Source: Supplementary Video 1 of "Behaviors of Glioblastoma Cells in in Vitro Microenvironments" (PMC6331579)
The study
The authors culture four human glioblastoma cell lines (LN229, SNB19, U87, U251) in a microfabricated 3-D model, an array of hollow micro-chambers moulded in collagen I gel (6 mg/mL) and closed with a collagen top layer. They compare cell shape, proliferation, migration and invasion of the surrounding gel.

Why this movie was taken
It is one of four matching movies, one per cell line, of cells in a single micro-chamber on Day 1 (seeding is Day 0). This one shows LN229, with no drug or other treatment mentioned. The cells express green fluorescent protein (green), which marks the cells themselves; the collagen is not labelled. Single panel, time-lapse fluorescence microscopy. The chambers are 200 × 200 µm; there is no scale bar or printed clock. The methods give one image every 15 min for 12.25 h for migration tracking, but this file has about 87 frames, so its interval and duration are uncertain.

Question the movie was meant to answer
What shapes do LN229 cells take in the collagen micro-chamber, and how, if at all, do they move?

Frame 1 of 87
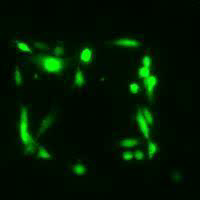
These LN229 glioblastoma cells have had about a day to settle in a hollow chamber of collagen I, and many have attached and spread along its walls. The cells fill with GFP, so the signal shows cell bodies and thicker processes, while the unlabelled collagen is revealed only by where they sit: they trace a square around a nearly empty centre. In other work, glioma cells grip collagen through integrins, push out actin-driven protrusions and pull themselves forward by actomyosin contraction. A wall gives them a surface to crawl along, and the gel behind it can be invaded.

Cell shape is already mixed. Spindle-shaped cells lie lengthwise along the walls, the longest spanning roughly a third of one side, which suggests adhesion and polarisation along the collagen. Others are compact and round, and could be weakly attached, preparing to divide or dying. Two small round cells side by side near a corner might be recent daughters, but one frame cannot show that. One tapered cell extends a thin process toward a rounded neighbour. The two cells beyond the square may rest on collagen outside the chamber; invasion cannot be inferred yet. The movie will test whether these shapes persist and whether the cells travel.

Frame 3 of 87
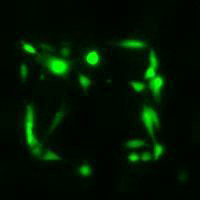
The LN229 cells are remodelling their shape quickly while mostly staying on the walls, as expected when protrusions are built and withdrawn faster than whole cells travel. All cells shift together, which is field drift, so only movement relative to neighbours counts.

Near one corner, a wall cell stretches from a short oval into a spindle reaching toward that corner. A once-round cell beside the same wall becomes tapered, its point directed into the chamber, so its roundness was not a fixed state; actin-driven protrusion probably underlies both changes. The cell in the diagonally opposite corner spreads a pointed process along the adjoining wall, while the dim oblique spindle moves away from that corner, perhaps on the collagen floor or roof.

Conversely, the oval cell near the top wall rounds into a brighter sphere, and the process linking it with its tapered neighbour is no longer visible. Mitotic rounding or detachment could explain this; no division has occurred. The paired small cells remain round.

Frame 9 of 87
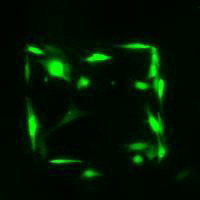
The LN229 cells are now polarising: several rounded or broad cells become tapered or spindle-shaped, and most stay on their wall. The bright sphere near the upper wall holds its shape at first, then abruptly sends out a point on one side and, soon after, on the other. It respreads as a single bipolar cell with no visible division, so mitotic rounding is now less likely than temporary loosening of adhesion. The triangular cell by the lower wall flattens into a long, thin spindle and advances along that wall, as expected if the collagen edge guides protrusion and traction.

The dim oblique cell broadens at its inner end while keeping a thin tail, and shifts inward relative to its neighbours: probably a lamellipodium leading and a rear still attached. The small round pair separates, one cell spreading toward the corner group. The tapered cell inside the chamber rounds up, so polarisation remains reversible. Sharper focus may exaggerate some thinning, but not these new processes.

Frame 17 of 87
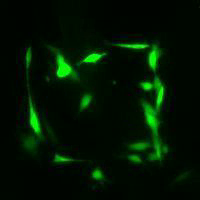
The LN229 cells now show two modes of movement: cells on the walls stretch and recoil along the edge, while cells off the walls can relocate. The small inner cell stays round at first, then elongates with a point toward the chamber centre and travels more than its own length that way, so it probably has the collagen floor or roof to grip.

The upper-left corner spindle lengthens toward the large bright cell, meets it, and is then no longer separable. The combined shape becomes angular, most simply two cells overlapping; fusion cannot be inferred. Below, a wall cell extends a thin process up to its neighbour, which shifts toward the vacated corner.

The lower-wall spindle stretches further, then abruptly shortens into a wedge with a thin tail, probably by adhesion release and contraction. The dim oblique cell thins and disappears as a diffuse signal appears near the lower-left corner: it retracted or left focus, so its broad inner end was not a lasting leading edge. No division is visible.

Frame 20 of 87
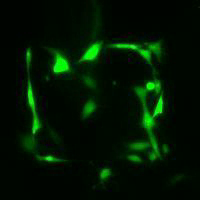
The LN229 cells are crawling along walls and bridging gaps, and protrusion now leads to real displacement. The lower-wall wedge first sends a thin process toward the near corner, then its body follows and the opposite tail shortens. This is a complete migration step, probably actin-driven extension, new adhesion, then actomyosin contraction and rear release.

At the upper-right corner, the cells rearrange into an arc that cuts across the corner and sends a thin process down the side wall, leaving a dimmer cell in the corner itself. Tension between separate attachments could lift a cell off the wall, though the arc may be two cells. Below, the small tapered cell rounds into a bright sphere; mitotic rounding and loosened adhesion both remain possible. Its neighbour extends a long, broad-ended process into the chamber.

A dim cell separates from the large bright cell and moves inward, supporting overlap rather than fusion. The faint streak beyond the top wall is too diffuse to call invasion.

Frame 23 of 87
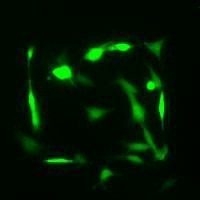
The LN229 cells are releasing attachments as well as making them, and what each cell lets go of now decides where it goes. The arc across the upper-right corner frees its side-wall end first, then recoils quickly into a compact body along the top wall beside its neighbour. That fits one stretched cell under actomyosin tension, leaving the separate corner cell braced along both walls.

The long cell inside the chamber migrates inward: its broad front advances, its body follows, and a thin tail stays anchored near the lower corner. The wedge on the right wall loses the point reaching toward it and flattens into a wall-aligned spindle.

The central cell turns its point toward the right wall, so its polarity is not fixed. The lower-wall cell appears to reverse away from its corner, if the thin spindle there is the same cell, making the earlier step non-persistent. The small sphere stays round and undivided.

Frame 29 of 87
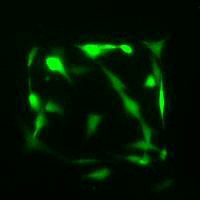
The LN229 cells are using walls as tracks and corners as junctions. The lower-wall spindle pushes a point into the near corner, bends around it within a few frames and climbs the left wall until it abuts the cell there. The crowded contact then resolves into three bodies, one leaving the wall for the interior. No cell rounded first, so the long wall "spindle" was probably two cells end to end rather than one dividing; which cell left is unclear.

The large bright cell becomes a teardrop, its body moving toward the upper-left corner and its taper pointing inward, as expected if contraction pulls it off a lingering rear adhesion. The strand across the chamber reaches almost to the top wall, with three swellings. It is now better read as a chain of cells than the single long cell I described, though GFP alone cannot show the boundaries. The small sphere on the right turns angular without dividing, favouring loosened adhesion over mitosis.

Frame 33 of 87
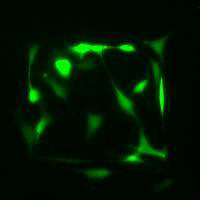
The LN229 cells are pulling along the links between them, and those links redistribute cells between the interior and the walls. In the strand across the chamber, the upper swelling slides toward the top wall and thins. It then joins the bright cells there as a second lobe, leaving only a fine thread to the middle cell. This supports a chain of separate cells, with the thread probably a stretched tail or retraction fibre. At the other end, the lower cell becomes three-armed as its arm toward the corner thickens and becomes indistinguishable from the small corner cell.

The teardrop moves inward while its taper shortens, so I correct my last reading: the taper was probably a pulling attachment, not a trailing rear. The small angular cell leaves the right wall and becomes a spindle, undivided, consistent with regained adhesion. The cell that left the left wall stretches obliquely, then shortens; its dim, diffuse signal suggests another depth.

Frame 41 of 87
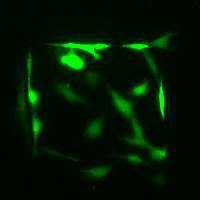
The LN229 cells keep reassigning their grip between wall, neighbour and interior. Once the fine thread to the interior cell fades, the two lobes at the top wall part: one flattens and sends a process toward the upper-left corner, while the other swings out as a bar, still touching the wall. The first cell's inward arm reaches it, and the second then realigns along the wall. Separate movements confirm two cells; contact or contraction might have guided the realignment.

Released at its upper end, the interior cell broadens but stays linked below. There, a rounded body becomes distinct at the corner, supporting a second cell rather than just a thickened arm. The teardrop rounds, briefly shows a side lobe, then elongates with a short link to the top wall, without visible division.

On the left wall, the lower cell straightens and extends a thin tail. The upper-right corner cell drops its side-wall arm and points outward, perhaps probing the gel, but its depth is unknown.

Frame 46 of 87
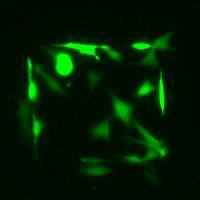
The LN229 cells are swapping anchors within a few frames, so contact with a wall or neighbour often redirects a cell without committing it. The right-hand cell of the touching pair on the top wall stretches along the wall, then peels partly away and dims. It reaches the spindle nearer the corner, loses its link to its first partner, then swings back to that partner by the last frame. Competing adhesions under actomyosin tension would explain this shuttling.

The strand in the chamber thins without breaking: its upper cell broadens while the neck below falls to about a fifth of that cell's signal, and the lower cell straightens toward its corner. Such a narrow neck supports separate cells joined by a link. The dim link near the upper-right corner frees its right-wall end and recoils into a triangle, so it was probably a stretched cell.

The cell that left the left wall sends a process back to it, so departure is reversible. The large bright cell loses its wall link and rounds up, still undivided. It now measures about 30 µm across against 23 µm before its side lobe appeared, so a second cell may be hidden in its outline, although a brightening of the whole field inflates it somewhat.

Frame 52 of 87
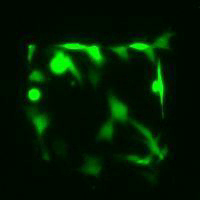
The LN229 cells are separating along the left wall, and one that loses its partner rounds up completely. The upper "spindle" there narrows at its middle and parts into two bodies. The upper one stays thin and reaches the corner, while the lower contracts from an oval into a smooth, bright sphere that persists. It has no visible process, so this is a good candidate for mitotic rounding, though detachment or early death would look similar; no division has followed. The dim cell beside it shortens and spreads, reaches back to the wall, then pulls its body into the gap, completing the return it had begun.

The large round cell gains a lobe that stretches into an inward taper, with a transient cleft between them. An overlapping second cell is as plausible as a protrusion.

On the right, the small spindle repeatedly touches the wall cell before compacting against it, suggesting that probing preceded stable adhesion. On the top wall, the shuttling cell leaves its first partner and contacts the spindle nearer the corner.

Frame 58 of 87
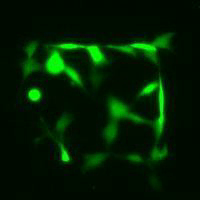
The LN229 cells are trading wall positions through newly made links. Near the lower-right corner, the strand's lower cell extends a side branch to the right wall, then swings onto the wall as a vertical spindle. It meets the tail of the wall cell above, whose body then slides down until the two are inseparable, while the corner group is left nearly detached. A lower-wall cell splits off toward that corner without rounding, so it was probably two cells end to end. The cell that had lain just outside the lower wall shifts about 13 µm inward and now straddles the wall line, so traffic near the walls also runs inward, though its depth is unknown.

On the left, the tapered cell resolves into two: a dim one heading inward and a brighter one moving past the corner onto the lower wall, trailing a long, thin process, probably a retraction fibre.

The small right-hand cell pivots back into the chamber, so its compaction was not the stable adhesion I suggested. The large cell's taper becomes a distinct spindle, favouring a second cell. The left sphere stays smooth, undivided and about 22 µm across. Its persistence would be long for an ordinary mitosis, but delayed mitosis, detachment and early death all remain possible.

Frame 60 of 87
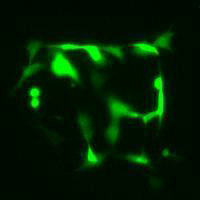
One LN229 cell has just divided: the smooth sphere by the left wall stays round for one more frame, then is replaced by two equal, smaller spheres pressed together along that wall. Together they keep about the same GFP signal as the 22 µm parent. This fits cytokinesis, in which a contractile actomyosin ring pinches the rounded cell in two. The furrow itself fell between frames. The cell had been round for about ten frames, so if that rounding was mitotic, this was a slow mitosis.

Migration continues around it. On the lower wall, the bright cell advances about 45 µm, more than its own length, and overlaps the dim cell ahead. Its long rear process fades, probably released, while the dim inner cell keeps pace through a thin link. The right-wall cell withdraws from the lower corner and bends an arm inward to meet the central cell's branch, as the small spindle rounds against the wall above. The corner group breaks up, leaving one small round body there.

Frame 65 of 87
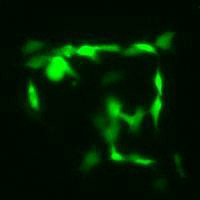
The LN229 daughters are respreading after division: the paired spheres by the left wall press into one oblong, then taper into a wall-aligned spindle. Regained integrin adhesion probably drives this. A shallow dip in GFP still separates two swellings along the spindle in the last frames, so two cells lying end to end are likelier than failed cytokinesis.

The leading lower-wall cell leaves the dim cell it overlapped, briefly rounds off the wall beside the central chain, then elongates and lands on the wall ahead, touching the next cell. Rounding here accompanies a change of anchor.

On the right, the inward "arm" I described was probably part of a separate cell. Its bright body shifts inward and becomes angular, leaving only a thread to the wall, while the wall column resolves into two spindles. The small corner cell moves about 25 µm outward beyond the square and elongates, a candidate for invasion, but its depth is unknown. On the top wall, one spindle shortens and turns mottled in the last frame, perhaps blebbing.

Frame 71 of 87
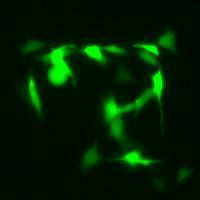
The LN229 cells are tightening a bridge across the chamber, turning a slack, bent link into a nearly straight one. The lower right-wall spindle broadens its inward thread and joins the V-shaped cell. The bend then rises, leaving a fine downward process that is gone a frame later, as if actomyosin tension pulled a lingering adhesion free. Meanwhile the upper wall cell shortens and rounds almost in place, and the lower one climbs the wall into it until the two are inseparable. They form one bright body with a long, thin tail left down the wall.

On the top wall, the mottled cell overlaps its bright partner, then stretches away on a thin link and reaches the large round cell. This active movement weakens my suggestion of blebbing as a sign of death. The leading lower-wall cell drops its link to the central chain and slides over the cell ahead.

The outer corner cell shifts farther outward, then broadens into a triangle; it remains an invasion candidate of unknown depth. The dip between the respread daughters fades as they lengthen into one spindle, so their boundary can no longer be followed.

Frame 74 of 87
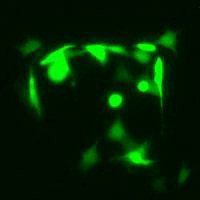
The LN229 bridge across the chamber has parted, and both of its ends have rounded. It pulls fully straight, then within one frame separates into two cells: an inner wedge still pointing along the old link, and a small rounded body near the right wall. A frame later both are near-spheres, the outer one still joined to the wall by a dim sheet. The join was therefore probably an adhesion between cells rather than fusion. Two causes fit. Tension may have broken the link, since interphase cells that lose adhesion also round up by actomyosin contraction (PMC10165398). Or the cells may be entering mitosis, dropping their adhesions as they round. The inner sphere is about 22 µm across, matching the left-wall cell before it divided, so mitosis is a serious alternative. The inner cell also loses the chain below, whose upper cell becomes triangular.

The right-wall cell meanwhile extends upward as its long tail thins and shortens, consistent with migration along collagen. Beside the large round cell, its partner spreads into an oblique spindle toward the left wall, and a thin link reaches the bright top-wall cell. The daughters' spindle stays essentially unchanged, with no boundary visible.

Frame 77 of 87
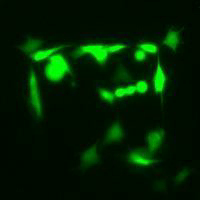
An LN229 cell has divided in the chamber interior. The inner sphere becomes slightly broad and square, then within one frame is replaced by two smaller bodies, after about two frames as a sphere. This fits anaphase elongation and cytokinesis, so its rounding was mitotic whether or not losing the bridge helped. One daughter regrows a point almost at once, while the other moves toward the outer sphere.

That outer cell, now without its sheet to the wall, becomes two-lobed and then resolves into a sphere and a smaller body, making a row of four. The parts look unequal, and one might be the dim sheet's own cell, so a second division cannot be counted. Re-formed adhesion may hold the row together.

At the upper-right corner, the dim cell that has been edging outward lets go of the top-wall spindle and now sits wholly beyond the square with short processes. It is a second invasion candidate, though its depth is unknown.

Elsewhere, the right-wall cell's body slides back down, trailing a thin upper process. Below it, a dim cell separates from the lower cluster and climbs to the right wall. The large round cell's partner leaves for the upper-left corner, confirming two cells there.

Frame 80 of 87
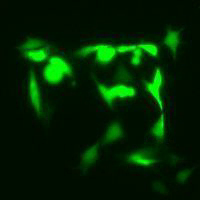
Another LN229 cell has probably divided, this time beside the top wall near the upper-right corner. The small sphere there stays round for one frame, then is replaced by two similar, smaller bodies that remain touching, as expected of new daughters after cytokinesis.

In the interior row, the outer sphere gives way to a dimmer, two-lobed body, which might be its own division. A frame later the row draws together into one arched, bright mass, while its inner cell extends a process back into the chamber. Renewed adhesion and cortical contraction could compact the cells, but their boundaries are lost, so I cannot count them.

The right-wall cell slides down as its upper process fades. Its tail meets a point sent up by the cell below, then the body forks, with one limb reaching inward. Two cells had merged on this wall earlier, so the fork may be the pair coming apart. On the top wall, the bright cell rounds up while its partner detaches and reaches the new pair; whether that rounding is mitotic is not yet clear.

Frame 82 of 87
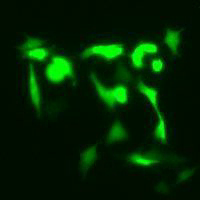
The LN229 cells near the upper-right corner are exchanging anchors, and one rounds up after its links are lost. The forked right-wall cell comes apart into two bodies of similar size: the upper one shifts upward and hangs from the corner spindle by a thin link, while the inward arm and tail form a separate oblique spindle. A frame later the link is gone and the upper body is an isolated small sphere, consistent with cortical contraction after release, though mitotic rounding remains possible. The spindle broadens but keeps its thin link to the cell below.

Along the top wall, the new pair, the neighbouring spindle and the corner spindle draw into one arch, hiding the daughters' boundaries. The bright rounded cell flattens along the wall undivided, favouring renewed adhesion over mitosis. In the interior, the row's outer end pulls in to a compact body while the inner cell lengthens its process toward the top wall.

By the left wall, a dim, diffuse body parts from the foot of the daughters' spindle and moves inward. The spindle keeps its length and signal, so this is probably another cell at a different depth rather than a departing daughter.

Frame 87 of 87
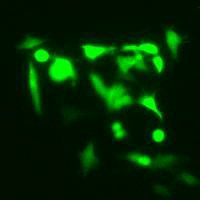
A fourth LN229 cell appears to divide: the triangular cell below the interior row withdraws its points and becomes a bright sphere, stays round for two frames, then is replaced by two small touching bodies. This fits mitotic rounding followed by cytokinesis.

Two other cells round up undivided. The lower right-wall cell does so as its thin link to the oblique spindle gives way, and the other lies below the upper-left corner; either could be mitotic or simply less attached. The isolated sphere near the upper-right corner instead touches the arch, parts from it and tapers, favouring loosened adhesion over mitosis.

On the top wall, the bright cell stretches a process to the arch, then loses contact and shortens into a wedge. The arch's inner limb spreads into the chamber, and the interior row's outer end also respreads.

LN229 cells thus switch between spindle, branched and round forms, shuttling between walls and neighbours, while invasion remains unproven.

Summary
LN229 cells use the collagen walls as tracks, and corners and neighbours as temporary anchors. Protrusion and traction, presumably driven by actin, integrins and myosin, turn small changes in grip into large changes in shape. Times are frame numbers because the interval is uncertain.

From frames 1 to 9, round or broad cells polarise, many along walls. By frames 17 to 29, cells crawl along edges, round a corner and enter the interior, while chains of cells span the chamber. From frames 33 to 58, links thin, part and re-form, and cells trade wall positions, often reversing. A bridge tightens by frame 71, then parts as both its ends round by frame 74. One cell leaves each right-hand corner and ends beyond the square.

Divisions appear only later: one by the left wall between frames 58 and 60, one in the interior between 74 and 77, and probable ones beside the top wall between 77 and 80 and below the interior row between 82 and 87. At the end, the cells still mix spindle, branched and round forms, mostly near walls.

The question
The movie answers shape clearly and movement partly. LN229 cells are not one shape: they switch between wall-aligned spindles, tapered or triangular cells, branched forms and spheres (frames 1, 23, 52, 71 and 87). They do move, by extending a process, shifting the body and releasing the rear, along walls (frames 20, 29, 58 to 65) and through the interior (frames 17, 23). A 100 µm scale bar flashed in frame 53 matches a chamber of about 200 µm, so distances can be given: one lower-wall cell advances about 45 µm between frames 58 and 60. Movement is often reversible, and several apparent single cells proved to be pairs or chains. Speed cannot be given without a reliable interval. Invasion is unproven but has two candidates. A lower-right corner cell travels about 60 µm outward from frame 59 to 87. The upper-right corner cell edges outward from frame 38, lets go of its last neighbour by frame 75 and shifts about 25 µm in all. Their depth is unknown and the collagen is unlabelled, so they might be crawling over the gel. A cell outside the lower wall also moves in to the wall line by frame 56.

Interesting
First, all recognised divisions come after frame 58, and some follow lost links, notably the interior cell after its bridge parted. Losing a link might favour rounding, or mitotic rounding might itself release anchors. The order alone cannot say which. A cell-cycle reporter with laser cutting of links, over repeated chambers, would test it.

Second, the left-wall cell stays round for about ten frames before dividing, against two to four for the other dividing cells here, and two or three for LN229 spheres followed through division in the paper's dish movie. If its rounding was mitotic throughout, its mitosis was delayed. Its daughters then respread into one spindle. A dip between them lasts until about frame 66 and the GFP signal is conserved, so two overlapping cells are likelier than a binucleate one. Chromosome, nuclear and membrane labels in confocal stacks would decide.

Third, the large bright body near the upper left grows from about 23 µm to more than 30 µm across, well above the 18 to 22 µm mitotic spheres, and never visibly divides, though neighbours join and leave it. It could be a giant cell, since multinucleated giant cells occur in LN229 cultures and increase after irradiation (PMC9865596), or a compact cluster. Confidence is low, because the signal saturates and the field brightens; nuclear counting and DNA-content measurement would distinguish these.

